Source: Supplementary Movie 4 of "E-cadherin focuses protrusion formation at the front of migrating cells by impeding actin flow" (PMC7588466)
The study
Primordial germ cells (PGCs) migrate singly through live zebrafish embryos using blebs, which are transient actomyosin-dependent protrusions. The authors alter the adhesion molecule E-cadherin and examine cell paths, actin and blebbing.

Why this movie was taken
It is part of the basic description of polarized, motile PGCs; no E-cadherin manipulation is described for these cells. Embryos were 10–14 hours post fertilization. After a title card, two example cells are shown in turn (Cell 1, Cell 2). Left panel: Myl12.1-EGFP, a myosin regulatory light chain; the paper notes that some of its signal is nuclear. Right panel: LifeAct-mCherry, reporting actin, in the same cell. Colours show signal intensity in arbitrary units (blue low, red high), with separate scales for each cell and channel. The white arrow gives the direction of migration. Imaging was in the focal plane of the actin signal, one frame every 2 s; the clock is in seconds (Cell 2 ends at 38 s). Scale bar 10 µm.

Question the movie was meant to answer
How are myosin and actin distributed in a migrating PGC, and how do these distributions relate to where blebs form, if at all?

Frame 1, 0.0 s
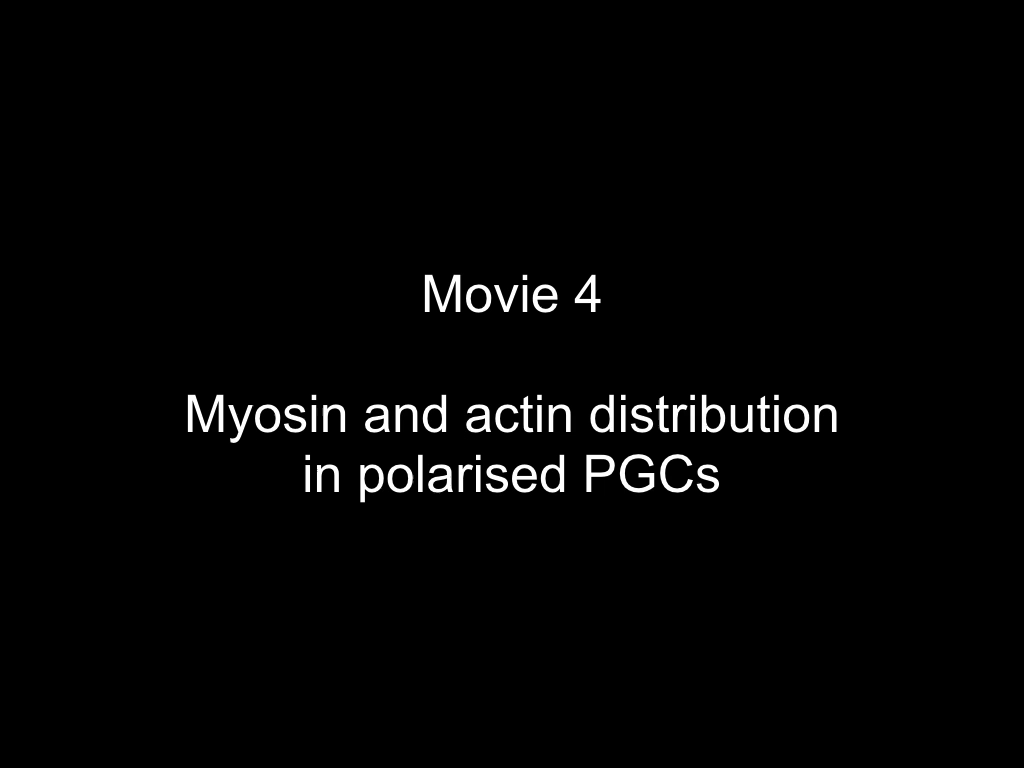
Zebrafish primordial germ cells travel one at a time through the embryo toward the developing gonad, guided by the chemokine Cxcl12a. Earlier work shows that they advance with blebs: myosin II pulls on the actin cortex under the membrane and raises pressure in the cytoplasm, and where the membrane detaches from the cortex or the cortex breaks, cytoplasm pushes out a rounded bulge with little actin at first. A new cortex then assembles beneath that membrane, and the bleb is retracted or the cell body follows into it. A polarized cell keeps most of its blebs at the front, and E-cadherin lets it grip neighbouring cells so that internal forces become movement.

These cells carry unmanipulated E-cadherin, so the movie asks how the motor and its filaments are normally arranged. Myl12.1-EGFP reports where myosin light chain sits, though not whether it is active, and part of its signal is nuclear; LifeAct-mCherry reports filamentous actin. Myosin could gather at the bleb-forming front, or bleb sites could follow actin or weak membrane attachment while contraction acts elsewhere.

No cell is visible yet. The title card calls the cells polarized, but their front, cortex and blebs remain to be seen.

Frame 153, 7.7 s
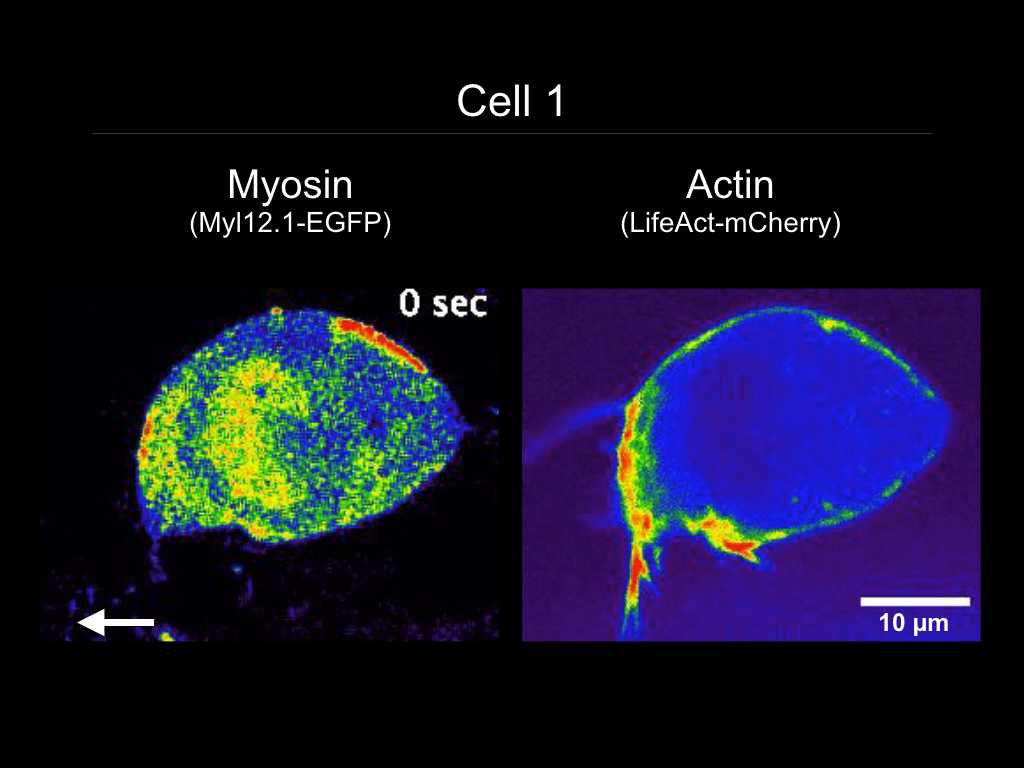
This germ cell keeps its actin and its most concentrated cortical myosin in largely different places. LifeAct is strongest along the leading edge, with a looser meshwork just behind it, and in spiky patches on the flank near the front, one of which continues into a thin process. Actin is probably being assembled or gathered there, perhaps where the cell grips its neighbours. Along most of the remaining cortex it forms only a thin layer, fading at the rear tip.

Myl12.1 instead peaks in a band on one rear flank, where actin is only moderate, so contraction is probably strongest there; the front edge carries just a short, narrower myosin patch. The broad interior signal is probably partly nuclear and should not be read as contractile myosin.

No rounded, actin-poor bleb is distinct in this first view (clock 0 s). If blebs form at the front, local myosin enrichment may not be what selects the site, since contraction elsewhere could raise pressure throughout the cell.

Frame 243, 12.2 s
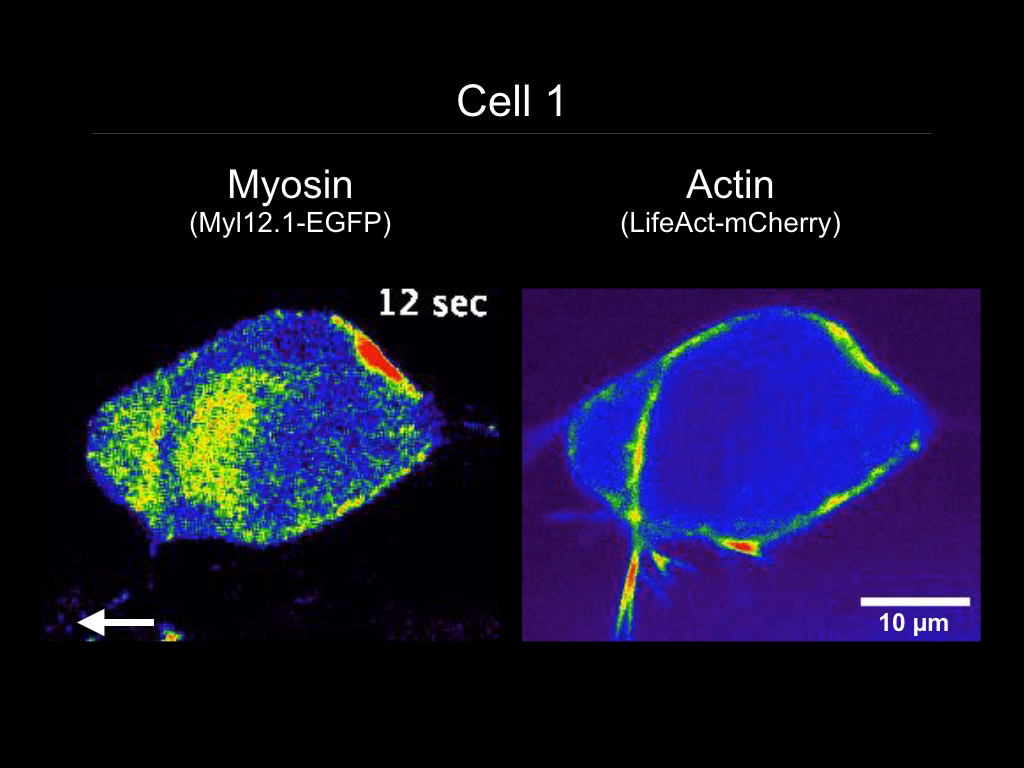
The germ cell has pushed out a bleb at its front, where actin was densest. Between about 4 and 6 s the membrane lifts off the cortex, and by 12 s it has advanced roughly 5 µm. The old cortex does not follow: it drifts about 1 µm rearward as a thinning actin band across the bleb's base, so detachment fits better than wholesale cortex breakage. Diffuse Myl12.1 fills the bleb, as expected if cytoplasm flowed in, and by 10–12 s a thin actin rim lines its edge, probably a new cortex assembling.

The small front myosin patch did not clearly intensify beforehand; its remnant stays with the old cortex. The rear-flank band meanwhile shortens and thickens, actin rises beneath it, and the rear tip moves forward about 2 µm. Contraction there probably helped drive the inflow. Still, the bleb arose where some myosin and much actin already sat, so local tension could have helped tear the membrane free.

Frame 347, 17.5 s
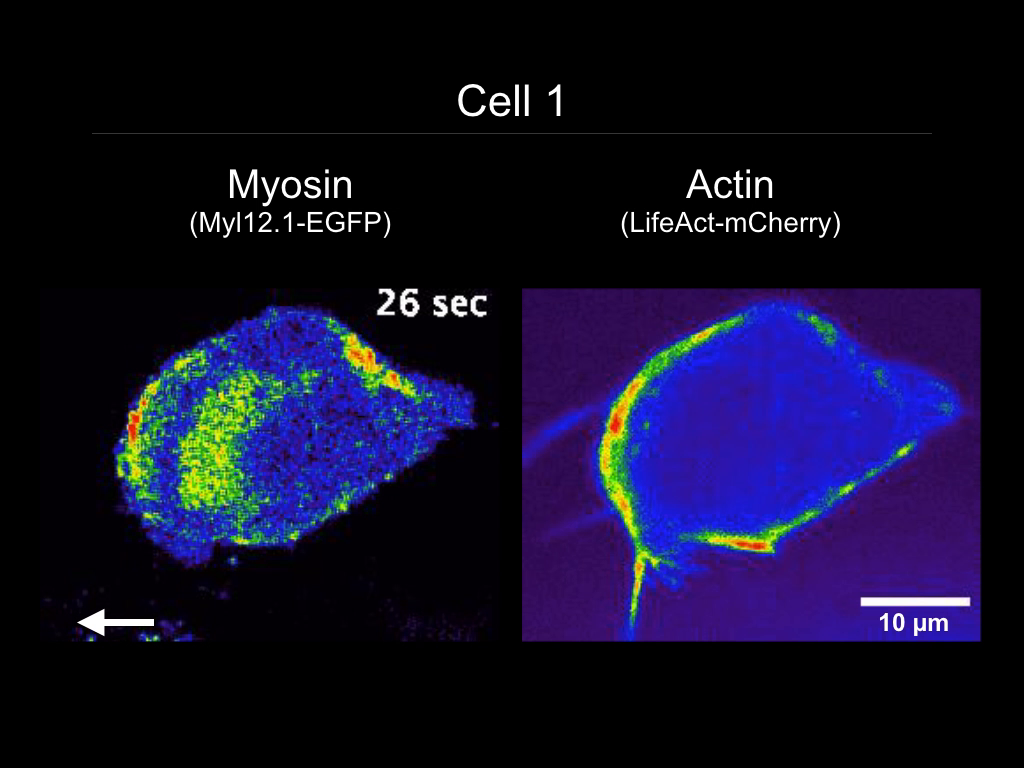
The germ cell has rebuilt a cortex beneath the bleb membrane and now partly retracts the bleb. The thin actin rim thickens from about 14 s while the old cortex at the base fades, nearly gone by 26 s, so that the new rim becomes the leading cortex. Myl12.1 collects there only afterwards, as a small patch at 16 s that lengthens along the rim. From then the front draws back steadily, at about 0.25 µm per second and by roughly 3 µm in all. Myosin at the front thus arrives late, which fits a role in retraction better than in starting the bleb.

From 22 s the rear tip pushes backward about 3 µm. A faint actin strand, the old cortex, stays across the base of the bulge, so this is a rear bleb, again formed by detachment. It lifts off at the rearward end of the myosin-rich flank, whose band had tightened earlier and whose actin and myosin now weaken, so strong local contraction may have torn the membrane free there. A smaller, actin-poor bulge also grows from about 16-18 s on the front flank beside the thin process. The polarity is therefore not absolute.

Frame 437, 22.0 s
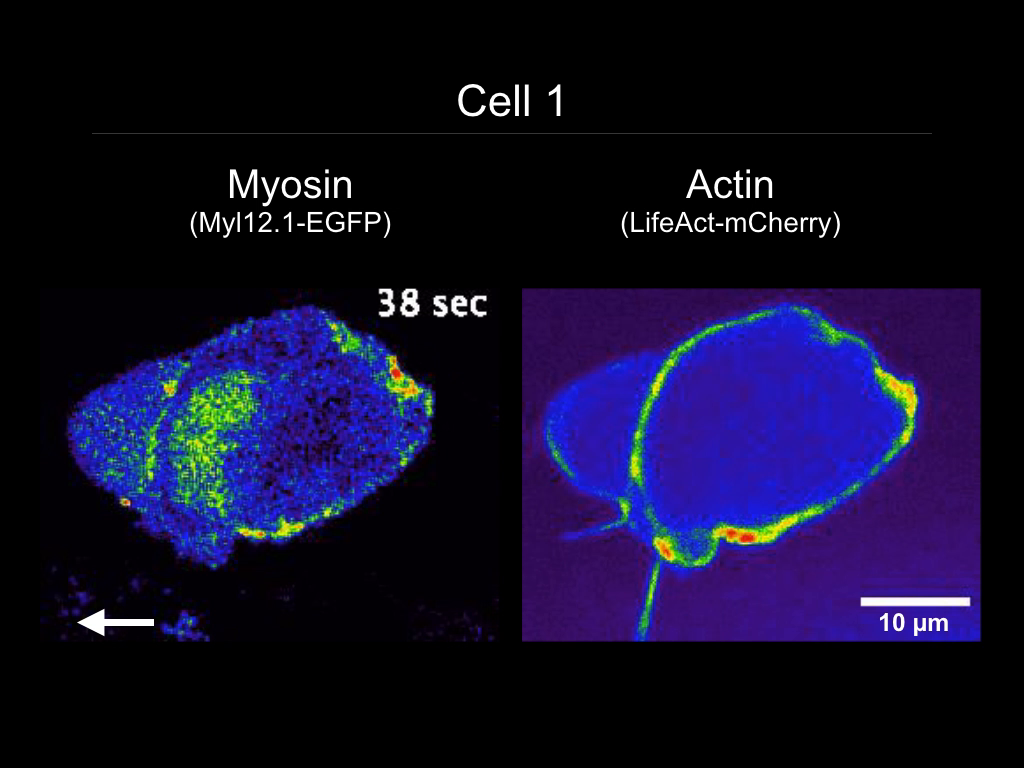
The germ cell launches a second front bleb, again by membrane detachment, and this time from a myosin-loaded cortex. Until 32 s the front cortex stays rich in actin, and Myl12.1 patches spread along most of it, standing out more strongly from the cytoplasm than at 26 s. At 34 s an actin-poor bulge rises from it, and by 38 s it reaches about 5 µm beyond the 26 s front. The old cortex stays continuous as a thinner actin band with less myosin. It slides about 2.5 µm rearward between 26 and 38 s without a clear jump as the membrane leaves, which fits continuing cortical flow or contraction better than sudden recoil. A faint actin rim already lines part of the bleb. The myosin recruited late to the first bleb may therefore help load the next.

Meanwhile, the rear bulge gains actin from about 28 s, then a strong myosin patch by 36-38 s, as the tip moves forward nearly 4 µm. That retraction probably helps push cytoplasm into the front bleb. From 30 to 36 s the membrane also lifts about 1.5 µm off the rest of the once myosin-rich rear flank, another low bleb. A small bulge low on the front flank gains an actin rim, without comparable myosin.

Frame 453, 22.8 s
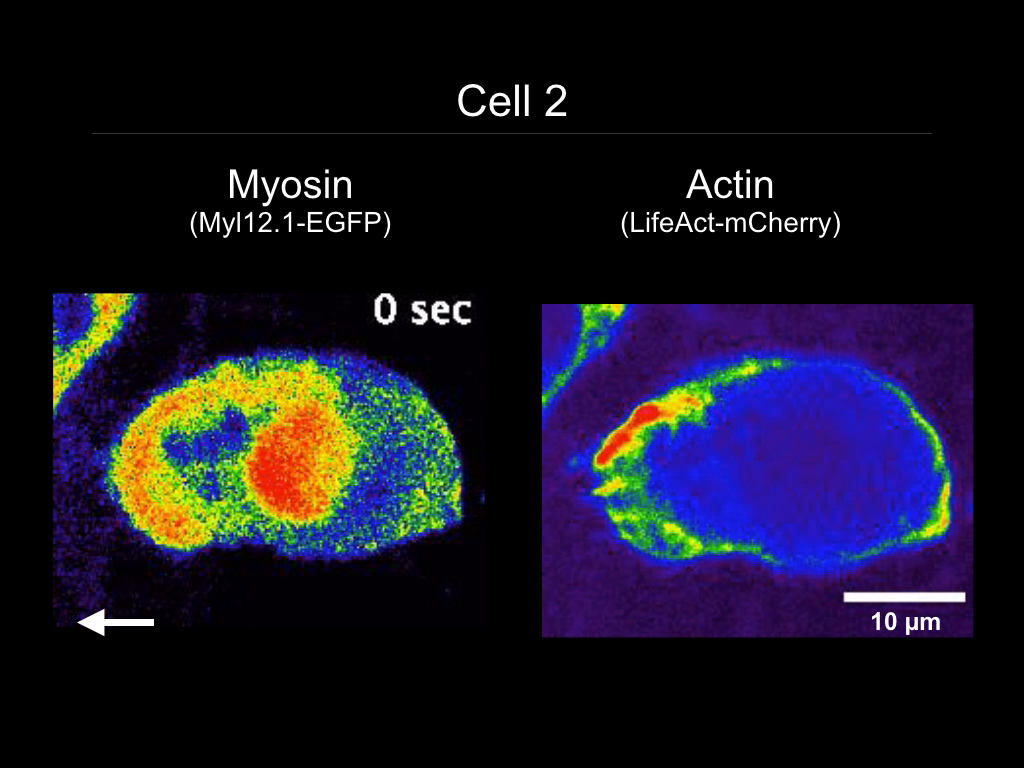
A second germ cell now tests whether the first cell's arrangement is general, and it also separates front and rear by actin. LifeAct is densest along one side of the leading edge, in a band with a ragged meshwork behind it, and looser, spiky bundles occupy the other side. The rear carries only a thin cortex, with a modest thickening at one corner.

Myl12.1 does not mirror this. Its strongest signal fills a rounded body mid-cell, probably the nucleus. A crescent several micrometres deep also fills the front, too thick to be cortex alone, so it is probably largely cytoplasmic myosin, perhaps excluded from the dark pockets by organelles. The rear edge has only faint, patchy myosin, without the first cell's sharp flank band, so a concentrated rear contractile zone is evidently not a constant feature of these cells.

No distinct bleb is visible yet. Myosin is plentiful near the actin-rich front, but whether it is cortical or active there remains unclear.

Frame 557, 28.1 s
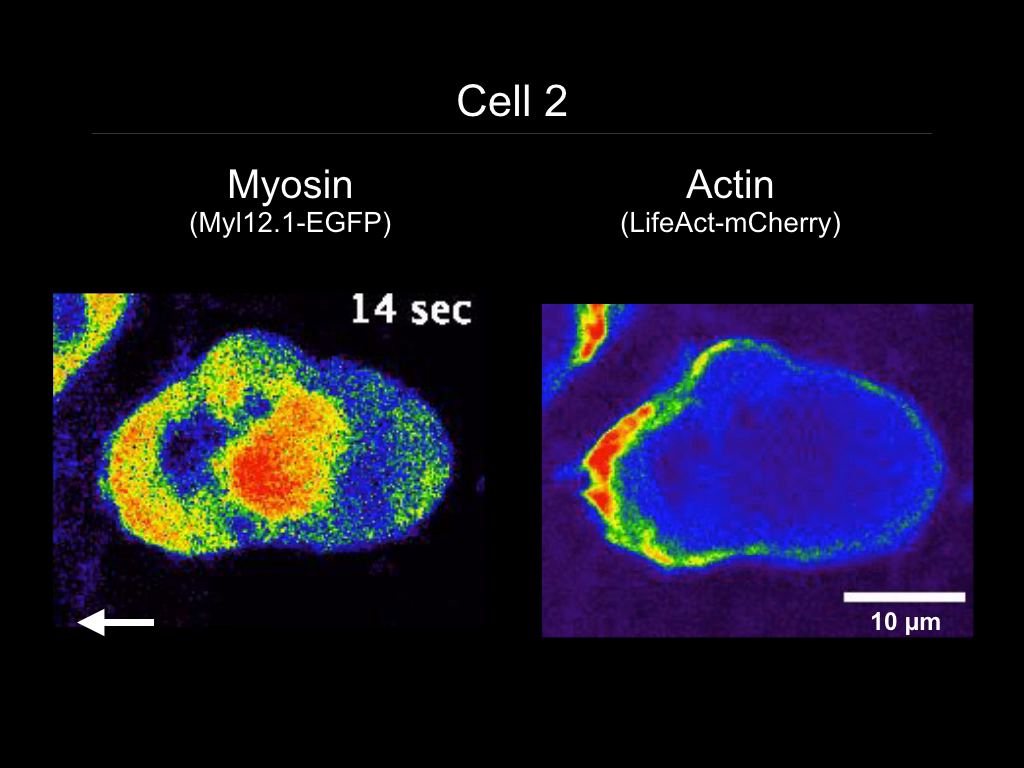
The second germ cell blebs from its front flank, several micrometres behind its densest actin. A low bump appears at about 4 s and reaches roughly 2 µm outward by 10–12 s. From 6 to 10 s, a faint actin strand at the base looks like old cortex left behind, so membrane detachment is likely here too. The bleb's thin actin edge strengthens by 14 s on the side nearer the front, where a new cortex is probably assembling.

Myl12.1 fills the bleb diffusely, with no cortical peak there beforehand, so local myosin accumulation does not explain the site. At the rear corner, a thin myosin patch overlies thickened actin until about 6 s; both then fade as the corner rounds and the rear moves forward slightly. Contraction there may have added pressure.

Meanwhile, the leading edge's loose actin meshwork gathers into a continuous dense band and advances only about 1 µm. Dense actin therefore marks the front without dictating where a bleb emerges, perhaps because thinner neighbouring cortex gives way more easily.

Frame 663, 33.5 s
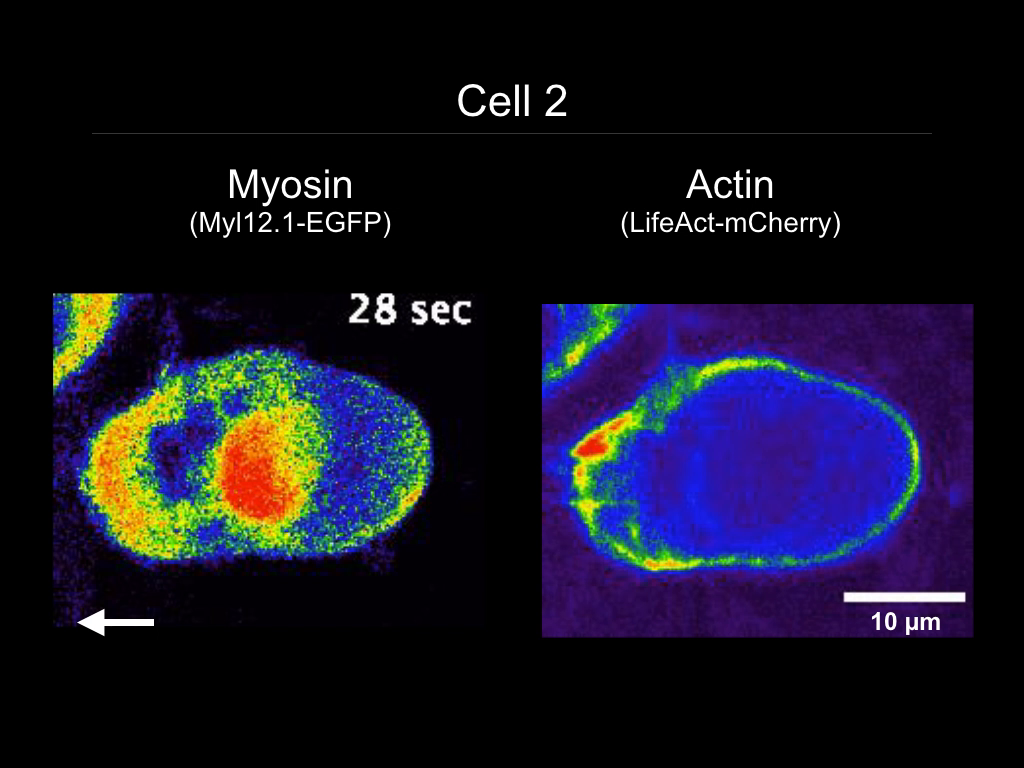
The germ cell draws in its flank bleb and tightens its rear while the front advances. The bleb's actin edge thickens along its crest, strongest around 22-28 s, as the bulge sinks by about 1.5 µm and its contour merges with the cell body. Myl12.1 forms no obvious peak on that rim, so any myosin pulling it in is modest, or falling pressure and tension in the neighbouring cortex do the work.

At the rear, actin builds from a faint edge into a continuous rim from about 20 s, and over the same seconds Myl12.1 gathers into a thin cortical band on one rear flank, densest at 28 s. The rear moves forward nearly 2 µm, consistent with local contraction.

The front gains about 1.5-2 µm. Its dense actin shrinks toward one spot, and by 28 s part of the leading edge has only a thin actin rim with loose strands behind it. There an inner actin band stays behind, or slips slightly rearward, while the edge moves ahead. This is probably a small new bleb leaving old cortex behind; no sharp cortical myosin peak preceded it.

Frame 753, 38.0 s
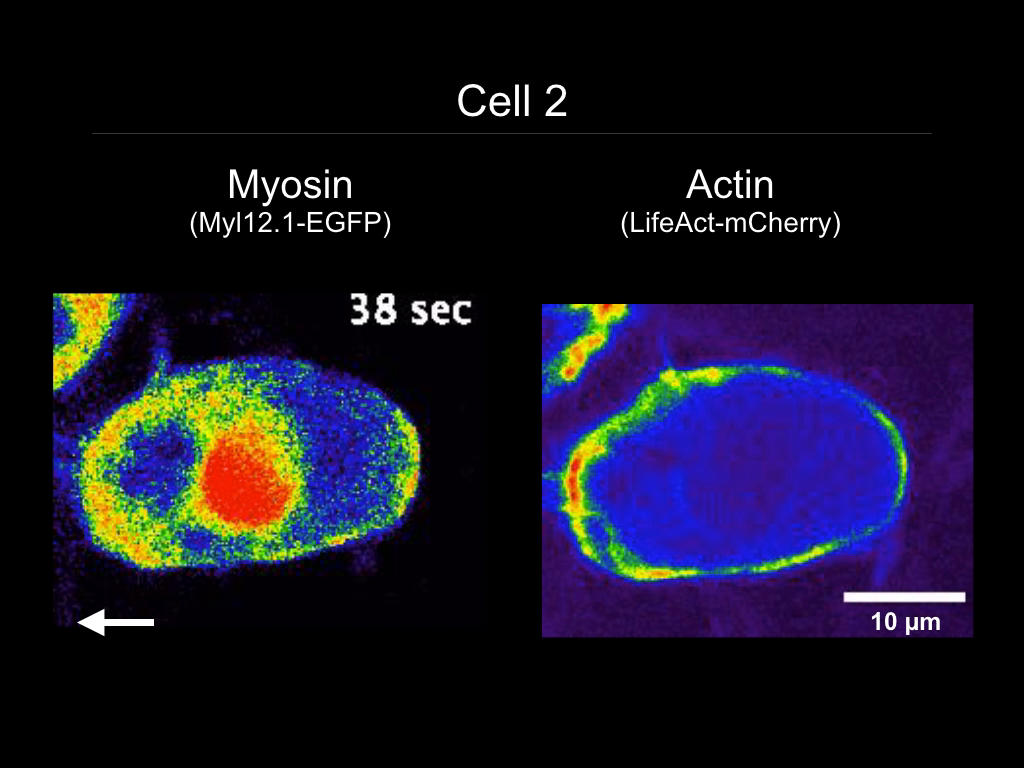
The germ cell ends by consolidating its front and drawing in its rear, without a distinct new bleb. Front and rear each move forward about 1 µm, the front mostly by 34 s, so the cell body keeps advancing. The stretch of front with only a thin actin rim at 28 s becomes a thicker, more continuous band by 38 s, with a faint strand still behind part of it. That fits cortex rebuilding after a small front bleb, though it does not prove one. The former flank bleb has flattened further.

Myl12.1 at the front remains broad and cytoplasmic, with no sharp cortical band. The rear myosin band weakens around 34-36 s, then appears at 38 s as thin patches along the rear edge and flank. Actin also dims and blurs at 34 s, and the dark pockets and a neighbouring cell change abruptly at 38 s, so shifts in focal plane may explain this as well as renewed contraction.

Across both cells, actin marks the front more reliably than cortical myosin does. Myosin built up along Cell 1's front before its second bleb, and its rear bleb arose beside the myosin-rich flank, but Cell 1's first front bleb and Cell 2's flank bleb followed no local build-up. Local myosin may help without being required; two cells, with no measure of myosin activity, cannot settle it.

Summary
These germ cells advance by coupling cortical tension to membrane detachment, followed by cortex rebuilding. In Cell 1, the membrane lifted off the actin-rich front at about 4-6 s and advanced roughly 5 µm by 12 s, leaving the old cortex across the bleb's base. Actin lined the new membrane from 10-12 s and myosin followed at about 16 s, as the front began to draw back. A rear bleb detached at 22-26 s, at the end of the myosin-rich flank, so front polarity was not absolute. As that bulge gained actin and myosin and drew in, a second front bleb detached at about 34 s and spread by 38 s, from a cortex that had by then accumulated myosin. Contraction at the rear may have helped drive cytoplasm forward.

Cell 2 also kept dense actin at its front, but it bulged about 2 µm from a thinner front flank from 4 s and drew this back in by about 28 s. Its rear gathered a thin cortical myosin band from about 20 s; front and rear had each moved forward about 3 µm by 38 s.

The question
The movie answers partly. Actin is densest at or near the front in both cells. Cortical myosin is patchier: it peaks on Cell 1's rear flank (12 s) and appears thinly at Cell 2's rear (28 and 38 s), while much interior signal is cytoplasmic or nuclear. Cell 1's front blebs arise from actin-rich cortex (4-12 and 34-38 s), but Cell 2's bleb forms beside the densest actin (4-14 s). Myosin built up along Cell 1's front from 16 to 32 s before its second front bleb, and its rear bleb lifted off beside the strongest myosin. Cell 1's first front bleb and Cell 2's flank bleb followed no such build-up. Local myosin enrichment therefore seems unnecessary but may contribute; two cells in one focal plane, without activity measurements, cannot establish the cause.

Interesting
First, Cell 1's rebuilt front cortex slides rearward at about 0.25 µm per second from about 16 s, and continues without a clear jump when the membrane detaches at 34 s, while a flank actin patch barely moves. Elastic recoil would predict a sudden step, so retrograde cortical flow, which in these germ cells needs actin polymerization and myosin [PMC8260996], seems more likely. I am fairly sure of the movement, less of the cause. Photobleached marks on the cortex, and laser cuts with and without myosin inhibition, would test this.

Second, in Cell 1 the base of both front blebs meets the flank near an actin-rich thin process (12 and 38 s). A grip on neighbouring tissue might pin the cortex and limit how far detachment spreads. This is speculative; imaging E-cadherin with a membrane marker, then severing the process, would test it.

Third, Cell 2's non-nuclear Myl12.1 signal is much stronger in its front half than its rear. This could be a reserve of myosin for new cortex, or organelles excluding cytoplasm behind. The asymmetry is clear, its meaning uncertain. An inert cytosolic fluorophore, nuclear and organelle markers, and photobleaching would distinguish these.

